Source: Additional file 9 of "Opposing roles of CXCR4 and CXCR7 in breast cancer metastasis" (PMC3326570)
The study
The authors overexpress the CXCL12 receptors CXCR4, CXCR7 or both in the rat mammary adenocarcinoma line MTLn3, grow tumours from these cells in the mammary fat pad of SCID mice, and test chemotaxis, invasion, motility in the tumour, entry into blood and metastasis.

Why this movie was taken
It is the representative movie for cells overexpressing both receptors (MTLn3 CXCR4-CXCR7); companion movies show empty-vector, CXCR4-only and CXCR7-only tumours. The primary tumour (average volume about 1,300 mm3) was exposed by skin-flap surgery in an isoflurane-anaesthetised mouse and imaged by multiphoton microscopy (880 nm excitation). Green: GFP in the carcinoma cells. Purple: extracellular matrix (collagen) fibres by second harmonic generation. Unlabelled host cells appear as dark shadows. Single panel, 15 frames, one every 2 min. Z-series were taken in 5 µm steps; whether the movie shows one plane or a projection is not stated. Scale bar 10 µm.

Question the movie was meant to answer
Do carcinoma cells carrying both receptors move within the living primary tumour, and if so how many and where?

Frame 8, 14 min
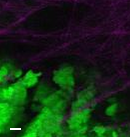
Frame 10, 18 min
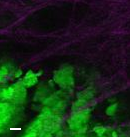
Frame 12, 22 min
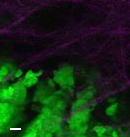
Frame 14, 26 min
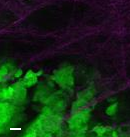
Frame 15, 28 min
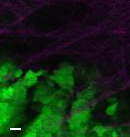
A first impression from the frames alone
Arm and opposite lobe protrude toward each other and become joined by faint GFP signal. Frames: the arm already points across the cleft. At 24 min a pointed extension appears on the opposite lobe, roughly in line with it. At 26 and 28 min faint GFP signal spans the gap, closing off a dark pocket beneath it. At 28 min the arm's tip looks longer on that side. Inference: the two carcinoma cells may be making a process-to-process contact, or bridging a small space before closing it, so the protrusion may seek a neighbour rather than the stroma. A shared cue inside the cleft, for example from an unlabelled host cell in the dark pocket, would also make both sides protrude inward. With both CXCL12 receptors present, one could speculate that scavenging by CXCR7 makes a local CXCL12 sink or gradient between facing cells; nothing here measures that. Overlap at different depths could look the same, and slow focal drift is present.

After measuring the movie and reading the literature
Faint signal joins two tumour-cell protrusions across gap
In one living mouse breast tumour, faint signal joins a cancer cell's protrusion to a wedge on the opposite tumour lobe in the last two frames, but the protrusion does not point at the wedge and the movie cannot show that they touch.

The tests that would settle this could not be run: the movie has no z-sections, one colour for all carcinoma cells and no receptor block. The one test of guidance that could be run came out against it.

At the margin of one living mammary tumour, a bright carcinoma cell pushes a short arm into a dark cleft. The first reader saw the opposite lobe protrude back, in line with the arm, and the two become joined. Part of this holds. The arm grows until 16 min and stalls with about 8-9 µm of dark gap ahead. At 24 min a wedge 4-5 µm long appears on the opposite lobe in a single step; at 26 and 28 min the dark gap (8-11 grey levels) carries about 40 and a dark pocket is closed off. The rest of the field is no less steady at those frames than before, so no jump of stage or focus explains it, although slow focal change is present.

Other measurements go against the reading. The arm slopes away from the wedge and its axis misses it by at least 5 µm. The join exists in 2 of 15 frames at thresholds of 25-40 and in none at 45 or above. The wedge does not advance after its first step. And the reader missed a third process: a tongue, from 16 min, comes up against the opposite lobe just below the later wedge, which may belong to that cell.

The simplest account is that several cells round one cleft protrude at different times and their processes overlap or touch for want of room (about 62%). Overlap in depth is the main rival (20%); guided contact is less likely (13%). What is seen is the timing and position of GFP. Membrane contact, cell identity, cause and any role of CXCR4 or CXCR7 are untested.

The paper's Figure 3b prints this field, follows both sides with arrowheads as motile cells, and its last panel shows the faint join; the text counts motile cells only. No such event was found in the empty-vector or CXCR7 movies (0 of 2), a weak negative, and the CXCR4 movie could not be played.

The nearest paper opened describes small protrusions of mammary carcinoma cells in vivo (PMC4227649). What is left as new is one brief, faint join: a new case of a known kind, worth a look at the original z-series and little more.

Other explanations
1. Guided process-to-process contact: about 13%. For: arm lengthens in frame 15; narrow ridge at x=44 in frame 14. Against: arm not aimed at the wedge, join absent at 45 and above, wedge stationary, 4 min only. A CXCR7-made CXCL12 sink is a subset of this, under 3%; nothing measures it.
2. Overlap at different depths, or a cell sliding into the section: about 20%. For: 5 µm z-steps, slow focal change, dim bridge, one-frame appearance of the wedge. Against: rest of the field shows no step at frames 12-14; this excludes a stage or focus jump, not a cell moving in z.
3. Summed edge blur, noise or compression: about 5%. Against: the plateau of 40-48 at frame 14 replaces 8-18 at frame 12. For: low intensity and threshold dependence.
Cutting across these: the wedge may belong to the tongue's cell and not to the lobe (perhaps one third). For: tongue tip next to the wedge site three frames earlier. Against: tongue persists as a separate ridge in frames 13-15.
An unlabelled host cell in the pocket as shared cue cannot be tested.

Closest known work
Nearest: PMC4227649 (opened, passages), multiphoton imaging of mouse mammary carcinoma with fast locomotion and small tumour-cell protrusions 1-3 µm wide, often next to collagen, macrophages and vessels. Same kind of behaviour; joining of two tumour-cell processes is not in the passages read. Left as new: only that, once, two such processes become joined by faint signal.
PMC3326570 (source, opened): same event visible in Figure 3b as motility; joining not stated.
PMC3496141 (opened, passages): same 30 min, 2 min assay, protrusion of half a cell diameter counted as motility.
PMC7226329 (opened, passages): review listing 4T1 tumour-cell and MTLn3-macrophage nanotubes and brain tumour microtubes in vivo. Thin tubes, unlike this broad dim join.
PMC13578765 (opened, passages): intravital tumour-cell nanotubes with two colours and 0.7 µm z; the evidence a real connection needs.
PMC2913244 (opened, passages): in neural crest, contact inhibits protrusion and Sdf1 stabilises it at the free edge; against the proposed reading.
PMC3113666: not in the open collection, not used.

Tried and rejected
Stage or focus jump at frames 12-14: rejected. Repeated frame: none. Summed edge blur: unlikely. My first report called the wedge nearly in line with the arm; the fitted axis shows it is not, so I withdraw that and lower the guided reading.
Join detector over the full frame with the scale bar masked: in the empty-vector movie it finds the small moving cell (87,86), which serves as positive control, and slow brightening regions, one of which (77,56) touches two existing green areas at threshold 30 and one at 40, rising gradually 17 to 47; not a clear step-like facing join, but a reminder that slow change can mimic joining. In the CXCR7 movie it finds nothing; a look at its motile corner shows small cells and a thin pale, SHG-like strand beside one, not two facing protrusions. That movie has no positive control within it, so the negative is weak. CXCR4 movie could not be opened. Nine searches of titles and abstracts found nothing closer.

